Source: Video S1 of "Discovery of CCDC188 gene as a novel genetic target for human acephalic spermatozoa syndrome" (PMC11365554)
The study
The authors study CCDC188, a testis protein of unknown function, starting from a gene variant found in an infertile man. They made Ccdc188-knockout mice with CRISPR/Cas9 and compared their sperm with sperm from wild-type (WT) mice, looking at count, motility and shape.

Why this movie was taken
It is one of a pair, S1 from WT mice and S2 from Ccdc188-knockout mice. By its file name and the supplementary caption this is S1, the WT sample; no label in the frames confirms the genotype, so this rests on the file order. It is a single panel of many live sperm in fluid, seen by transmitted light with no fluorescent marker; bright halos and the slight colour are optical. The paper took sperm from the cauda epididymis for its stained preparations; the source for the movie is not stated separately. The file has 233 frames. No clock, frame interval or scale bar is given.

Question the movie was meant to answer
How do the sperm in this sample move, and what do they look like?

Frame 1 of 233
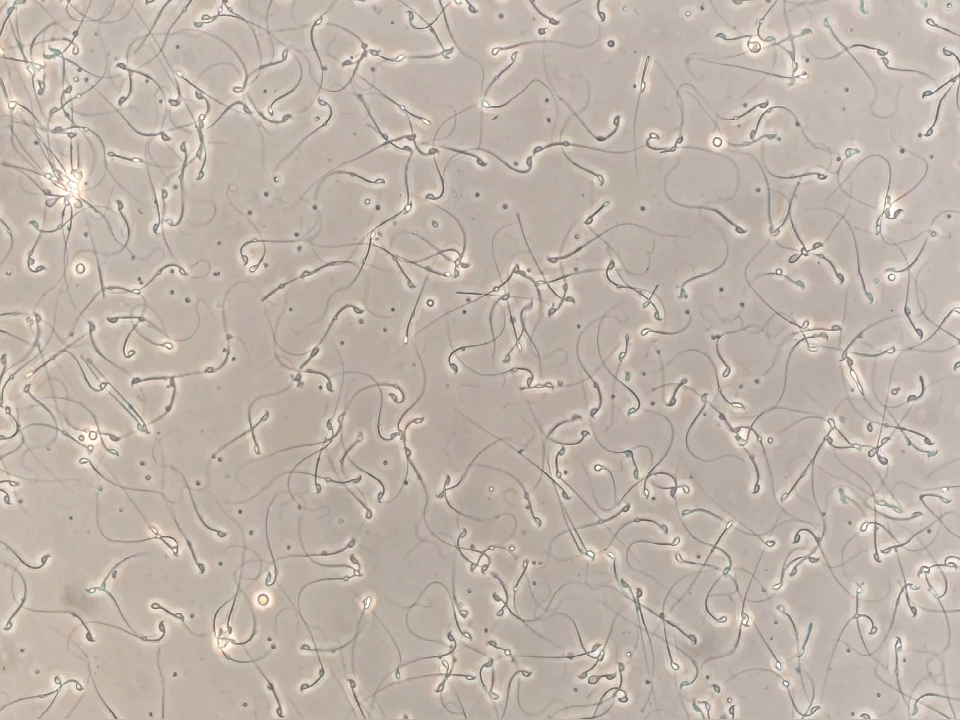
These are mouse sperm, presumably wild-type, each built to carry a haploid nucleus with its own engine. The head holds condensed DNA under an acrosome and is joined through a neck to the flagellum. Behind the neck, the midpiece wraps the axoneme and outer dense fibres in mitochondria, and the longer, thinner principal piece carries a fibrous sheath. From other work, axonemal dyneins burn ATP to slide microtubule doublets, and the neck anchors the tail so that this sliding becomes bending waves that push the head forward. Comparison with the knockout will ask whether losing CCDC188 disturbs this build or its movement.

Here the cells look largely complete: where they can be traced, small, often hooked heads sit on a thicker midpiece that tapers into a faint, long tail. Many midpieces carry a small bead some way behind the head, probably a retained cytoplasmic droplet, as is common in epididymal mouse sperm; the free round particles may include shed droplets. The flagella are caught in varied bends, from nearly straight to deeply curved, as expected of cells beating out of step, but one frame cannot prove movement. Most cells lie dispersed or crossing, while a few gather head-to-head in a tight cluster.

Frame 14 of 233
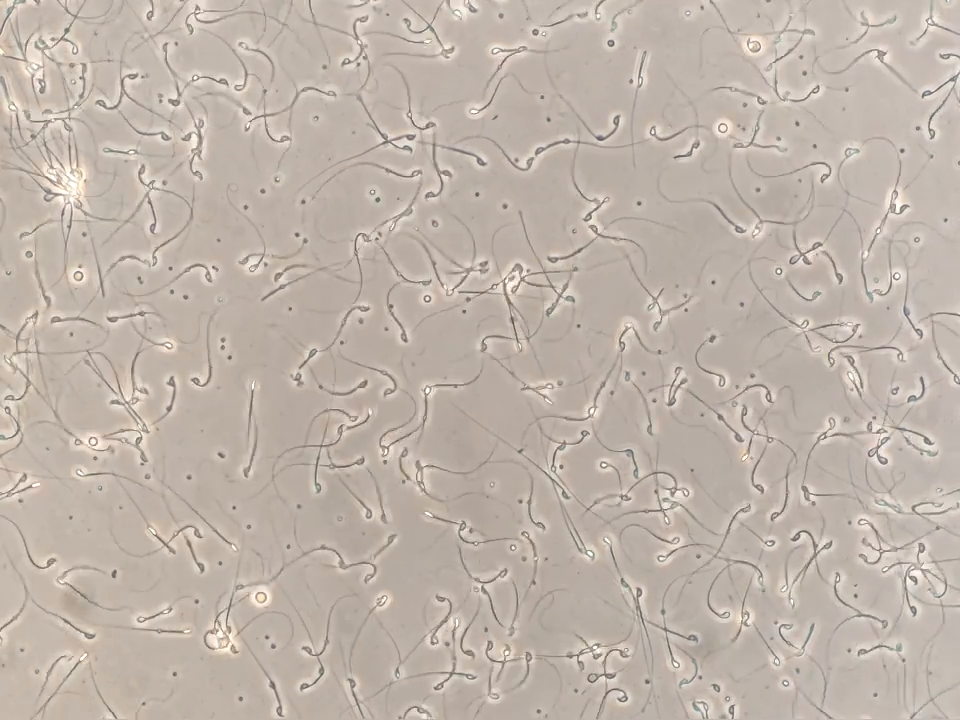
Most of these sperm are alive and beating, which settles what a single frame could not. Midpieces and tails take new curves within two or three frames, some reversing their bend, as expected when dyneins on opposite sides of the axoneme take turns sliding the doublets. Many heads also shift and turn, and gaps between cells fill and empty, while most free round particles stay nearly in place. The movement is therefore driven by the cells themselves and not by flow. Heads move together with their tails, so the necks appear to be transmitting the force.

Motility is mixed. Some sperm, including a straight pair lying side by side, hardly change and are probably dead or stuck to the glass. Others sweep their tails while their heads stay almost in place, so beating does not always become progress. The head-to-head cluster stays put while tails around it rearrange, probably because the joined heads pull against one another. Without a frame interval, beat frequency and speed cannot be given.

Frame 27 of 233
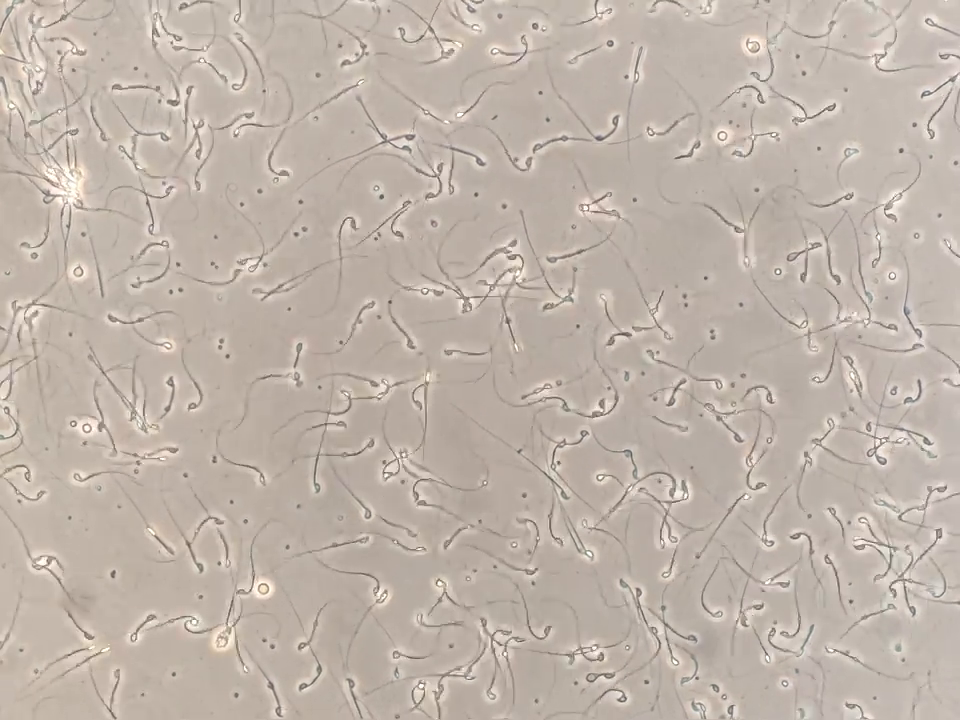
The sperm keep beating with no sign of slowing, and the population now sorts into two groups. In the motile group, cells bend, turn and leave their places, so that much of the crowd has been rearranged, with some midpieces going from nearly straight to strongly curved. Sustained beating means that ATP supply and dynein activity are holding up in these cells. The other group, including the straight pair and several curved sperm, keeps almost the same position and shape. A fixed curve in these cells is therefore not a beat; they are probably dead or stuck.

Some motile heads look broad and hooked at one moment and narrow and bright at another. This probably reflects rolling, because the flat mouse head looks thin edge-on, although a focus change could look similar. Floating particles creep slightly, mostly in one shared direction, while specks settled on the glass stay put, so a weak fluid drift is likely; at roughly a twentieth of a midpiece length over these frames it cannot explain the sperm's movements. Crossing paths make individual swimmers hard to follow, so the fraction that progresses remains uncertain.

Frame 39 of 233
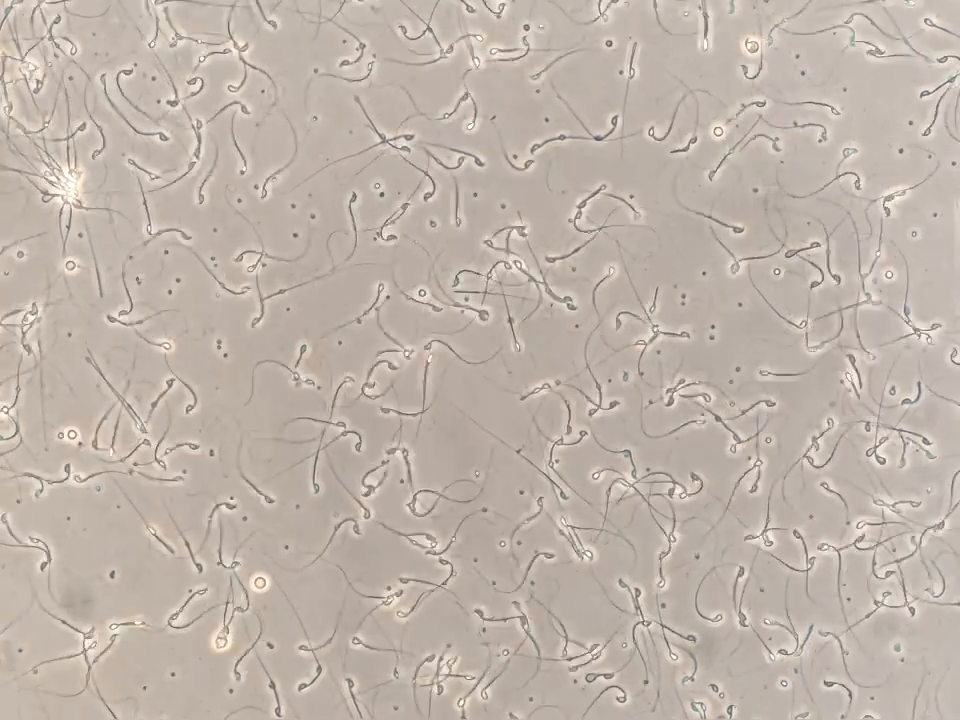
The motile sperm now show tail beating producing head-first progress. One cell enters a gap that was empty at the start of the interval: its head leads and its tail trails. Its midpiece goes from nearly straight to arched and back to nearly straight, while its head swings sideways and changes from hooked to narrow. Its small net advance for so much swinging suggests that much of each stroke turns the cell. The changed head outline fits rolling, but does not prove it. The head follows the midpiece throughout, so this cell's neck is holding under load.

Elsewhere, neighbours keep trading places and new bends, while the straight pair and fixed-curve cells remain unchanged beside them, so the inactive group is still inactive. The head-to-head cluster also holds together. Floating particles keep creeping in the same shared direction as before, which fits a steady weak drift with some stirring by tails; it is far too small to explain the sperm's varied movements.

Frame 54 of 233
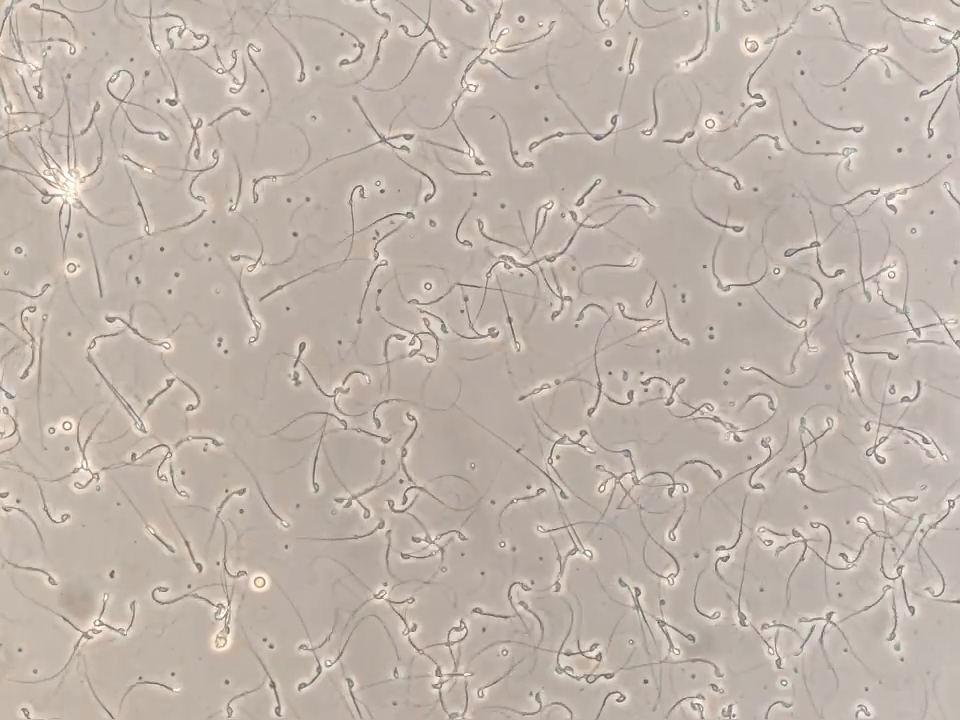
Attachment, rather than a weak motor, now looks like the main limit on progress for several live sperm. Two small groups near the middle of the crowd stay at the same sites throughout, while their midpieces and tails swing into new curves and fan out differently. Their axonemes are plainly working, but with heads probably stuck to the glass or to one another, the thrust turns or shakes the cells instead of carrying them away. Limited progress therefore need not mean a faulty flagellum.

Unattached sperm keep leaving their places: one nearly straight cell soon disappears from its position, and neighbours enter new arrangements around it. A sperm whose head stays fixed beside the open fluid shows something different. It bends sharply just behind the head, holds that hook for about eight frames, then swings out of it and beats again, so its motor can pause and restart, probably because dynein activity stops switching sides for a while.

The straight pair remains unchanged, and the large head-to-head cluster holds together. Floating particles still creep in a common direction on average, although passing tails stir some off course, while settled specks do not move.

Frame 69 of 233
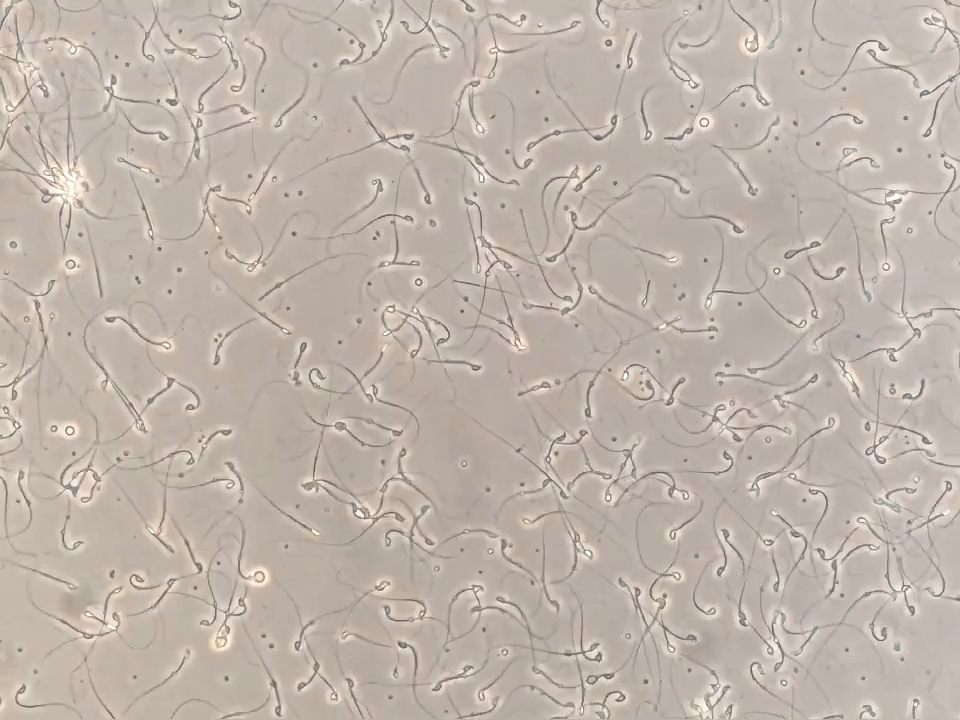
Two neighbouring sperm now show that sustained beating produces steady progress once a head is free. Both move the same way across the middle of the crowd, head first, each gaining something like a midpiece length. In one, the midpiece goes from an arch to an S-shape, nearly straight and arched again, as expected if dynein activity keeps switching sides and bends travel tailward. The other gains similar ground with a nearly straight midpiece, so progress does not need large bends there; the thinner tail, hard to see, probably supplies much of its thrust. Its head looks narrow in most views, giving no clear sign of rolling, although turns between views could be missed.

Beside them, the anchored group still fans its flagella without leaving its site, which supports attachment as the limit. The straight pair and several fixed-shape cells, some with beads on their midpieces, remain inactive, and the head-to-head cluster persists.

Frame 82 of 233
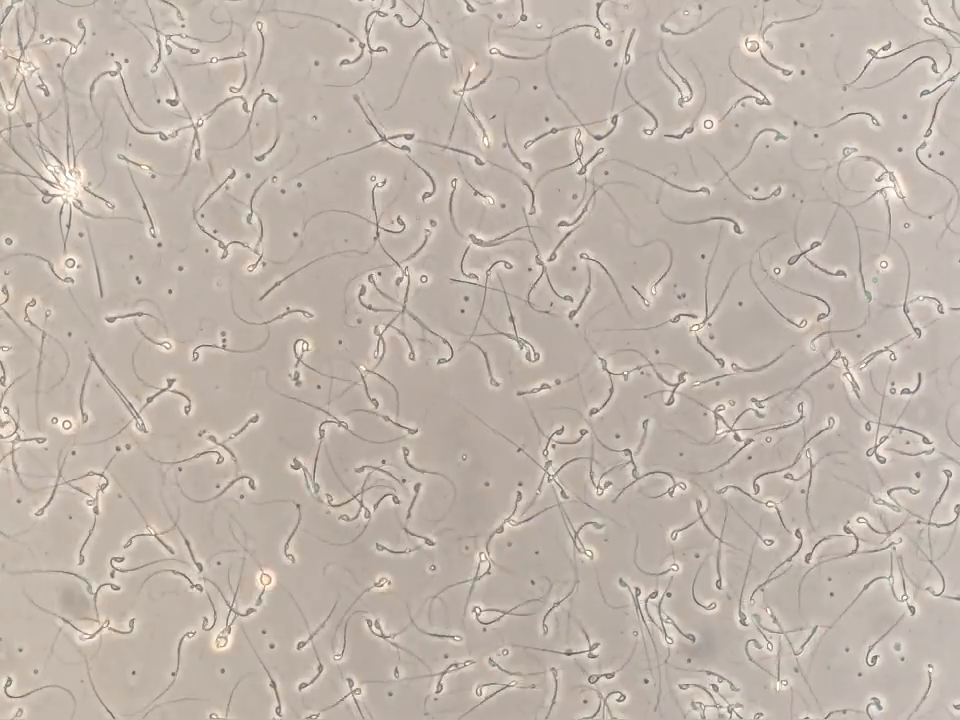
Two swimmers show the same motor producing forward progress or a change of heading, depending on the bend it makes. One free sperm keeps its heading while its midpiece bows to one side, curls to the other, straightens, then repeats that order about seven frames later. This repetition fits a regular beat in which dyneins on opposite sides of the axoneme act in turn, although faster cycles could be missed between frames. Its head gains less than half a midpiece length, so much of each stroke still goes into side-to-side movement.

Just below it, another sperm starts with its head leading away along a gentle arch, then bends sharply and keeps its head on the new, nearly perpendicular heading. Its tail now trails in a strong curve, which suggests that an asymmetric bend steered it, though the head may be catching on the glass.

Both heads stay with their midpieces through these bends, so their necks hold. The anchored group still beats in place, and the straight pair and head-to-head cluster persist.

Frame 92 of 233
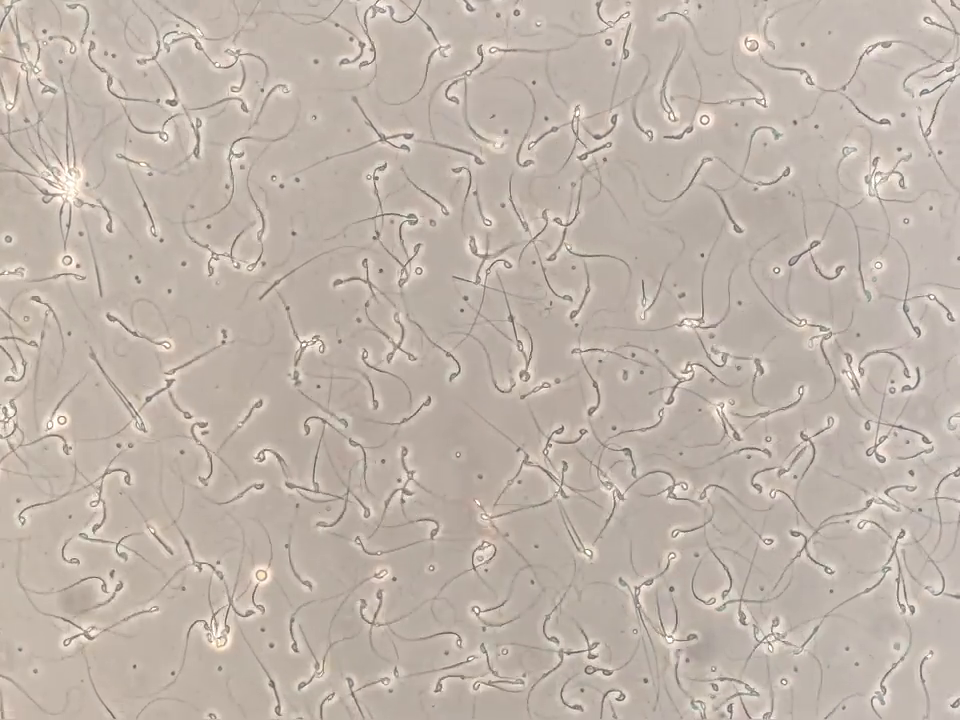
Two sperm joined at the head now swim as a unit, so a bond between heads is not the same as an anchor. Just past the end of a straight, motionless neighbour, two overlapping heads form one small round body with two midpieces behind it. The midpieces bend together, close up and part again, returning to a similar arrangement after about seven frames, much like the free swimmer's earlier cycle. Meanwhile the heads advance by about half a midpiece length. Both axonemes are evidently working and their thrusts point roughly the same way; in other mouse preparations, head-joined groups can also swim along together [PMC4354980]. What holds the heads, whether their hooks, sticky surfaces or debris, cannot be seen.

To the left of that pair, a single sperm swings its head from one heading to another and partly back, as its midpiece changes from arch to cup to nearly straight. It ends about half a midpiece length from its start, so bends on alternating sides turn it but still yield some progress. The fixed-head sperm beside the open fluid holds a sharp bend behind its head for about eight frames and then springs straight, a second pause in its beat.

The straight pair and head-to-head cluster persist, while neighbouring sperm keep rearranging without obvious loss of activity.

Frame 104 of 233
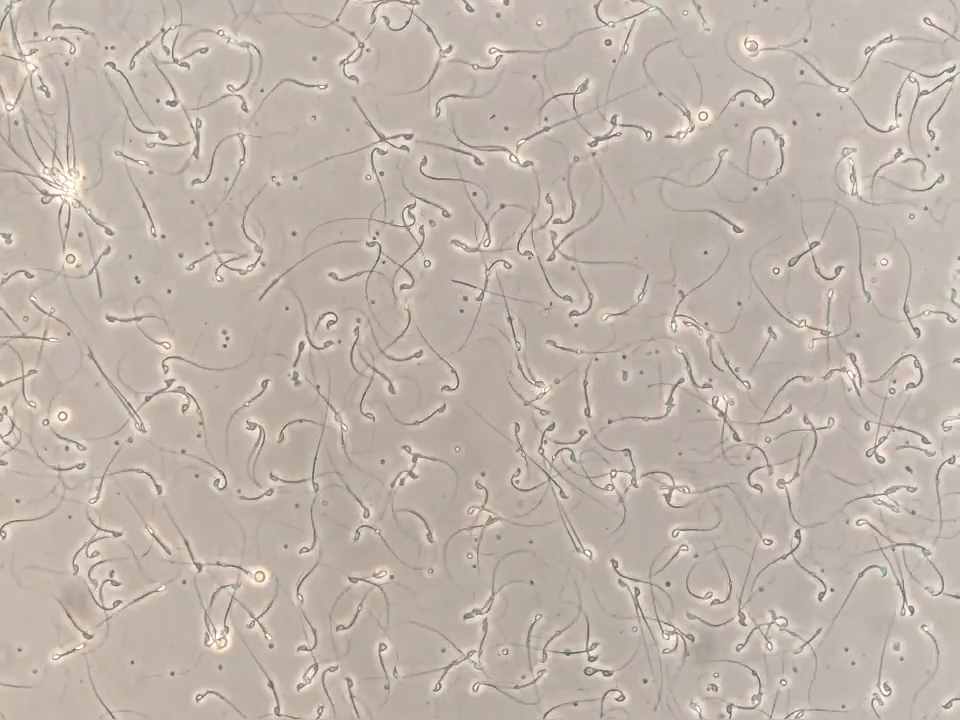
The sperm keep beating steadily, and one at the edge of an open space shows its flagellum bending well beyond the midpiece. The midpiece arches, flattens and tips the other way, then repeats that order about six frames later, while the exposed tail behind it lies in broad, changing S-curves. Active sliding therefore probably extends through the principal piece, although this sampling cannot follow a single bend tailward. Its head gains only about a third of a midpiece length, so much of the stroke still goes into turning.

A sperm below it does better, moving head first by nearly a midpiece length as its midpiece changes between cup, S-shape and nearly straight. To the upper left of the open space, another bends and straightens as it advances until its head meets that of a slower neighbour. Such contacts could start new attachments, but sticking is not yet shown.

The head-joined pair also keeps going. Its two midpieces run side by side, part into a loop and close again while its heads advance by about half a midpiece length more and come up against the head of a small motionless sperm. The straight pair and head-to-head cluster persist.

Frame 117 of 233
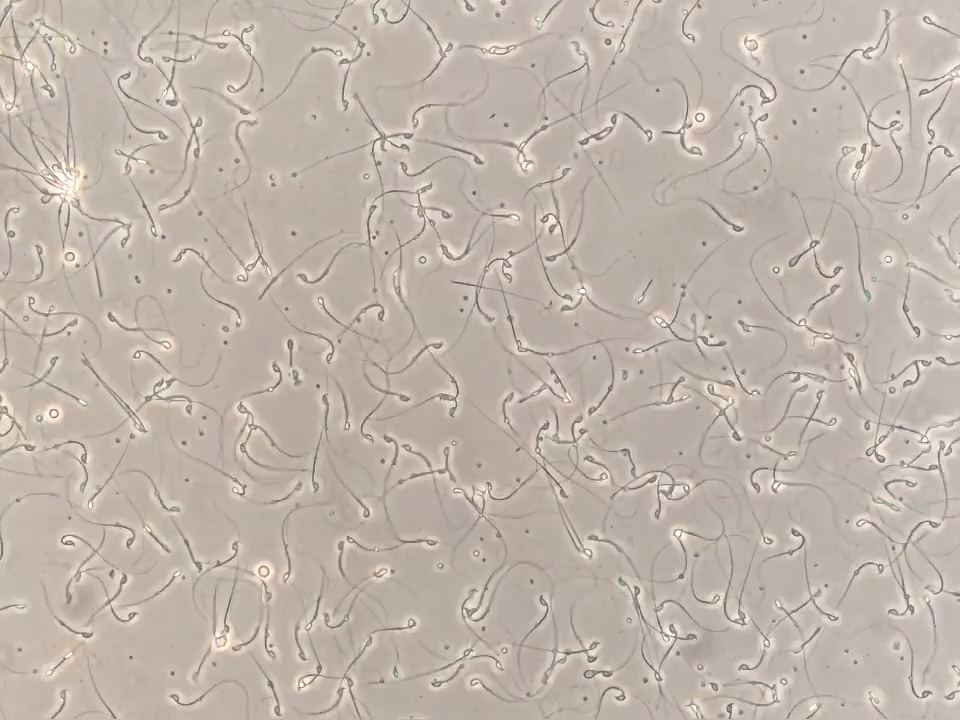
A looped outline in this sample can be two joined sperm rather than one deformed tail, which matters for judging shape. In the centre of the crowd, two sperm with their heads together part their midpieces until these enclose a loop, close it within about two frames, and later bend side by side into one arch, while their heads gain little ground. Both axonemes are probably working in changing phase, so a single still could mistake this pair for a coiled, malformed cell.

The head-joined pair that had met a small motionless sperm now slides past it by over half a midpiece length, so contact need not become attachment. Just above and to the right, a swimmer with a narrow, bright head comes up against two neighbours' heads: one of these does not move, while the other re-curves its flagellum with its head held in a small area. Between these sites, what appears to be one swimmer, its midpiece mostly gently bent, advances by over half a midpiece length until its head meets that of a motionless sperm. This contact comes only at the end, so sticking remains unproven.

The straight pair and head-to-head cluster persist, and activity elsewhere shows no clear decline.

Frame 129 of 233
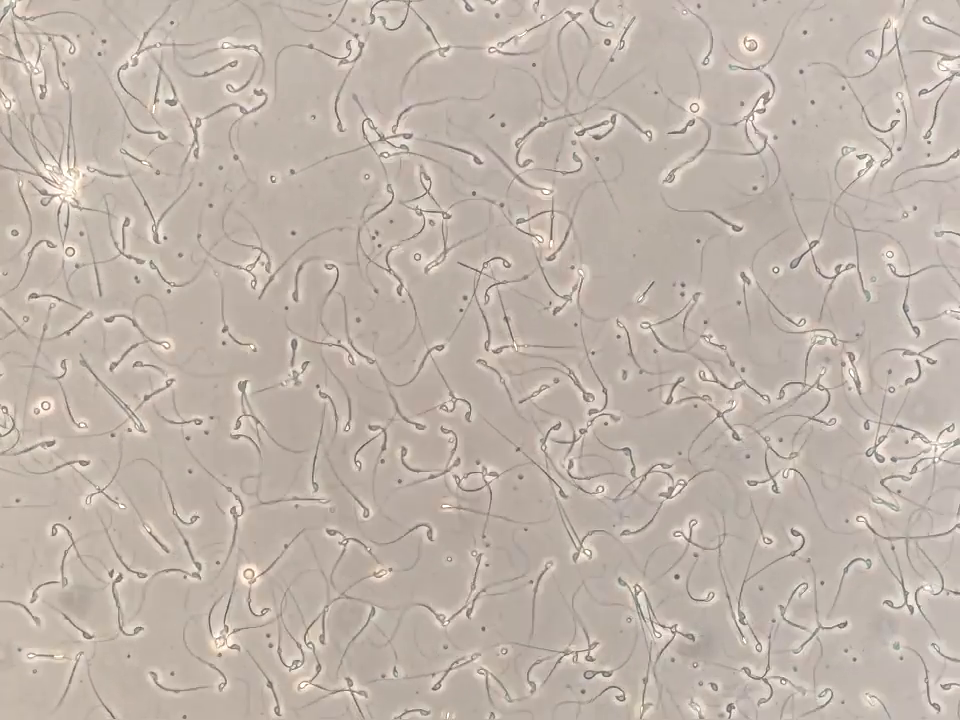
The sperm keep beating, and one now advances unevenly, so a brief halt does not mark a cell as immotile. In the centre of the crowd, a sperm with its head pointing away from an arched neighbour gains little ground at first while its midpiece changes curve. Over the last few frames, what appears to be the same cell moves about half a midpiece length head first, its midpiece nearly straight. Its head may have slipped free of a weak attachment, or its beat may have become more symmetrical. The arched neighbour re-curves while its head stays nearly in place, again fitting restraint rather than a dead motor.

Above and to the right, a swimmer, possibly two sperm lying closely side by side, swings into an open space as its midpiece bends, with a long tail trailing. Nearby, a narrow head with only a short visible stub hardly moves; it may be a broken cell, although its tail could be out of focus.

The straight pair and head-to-head cluster persist.

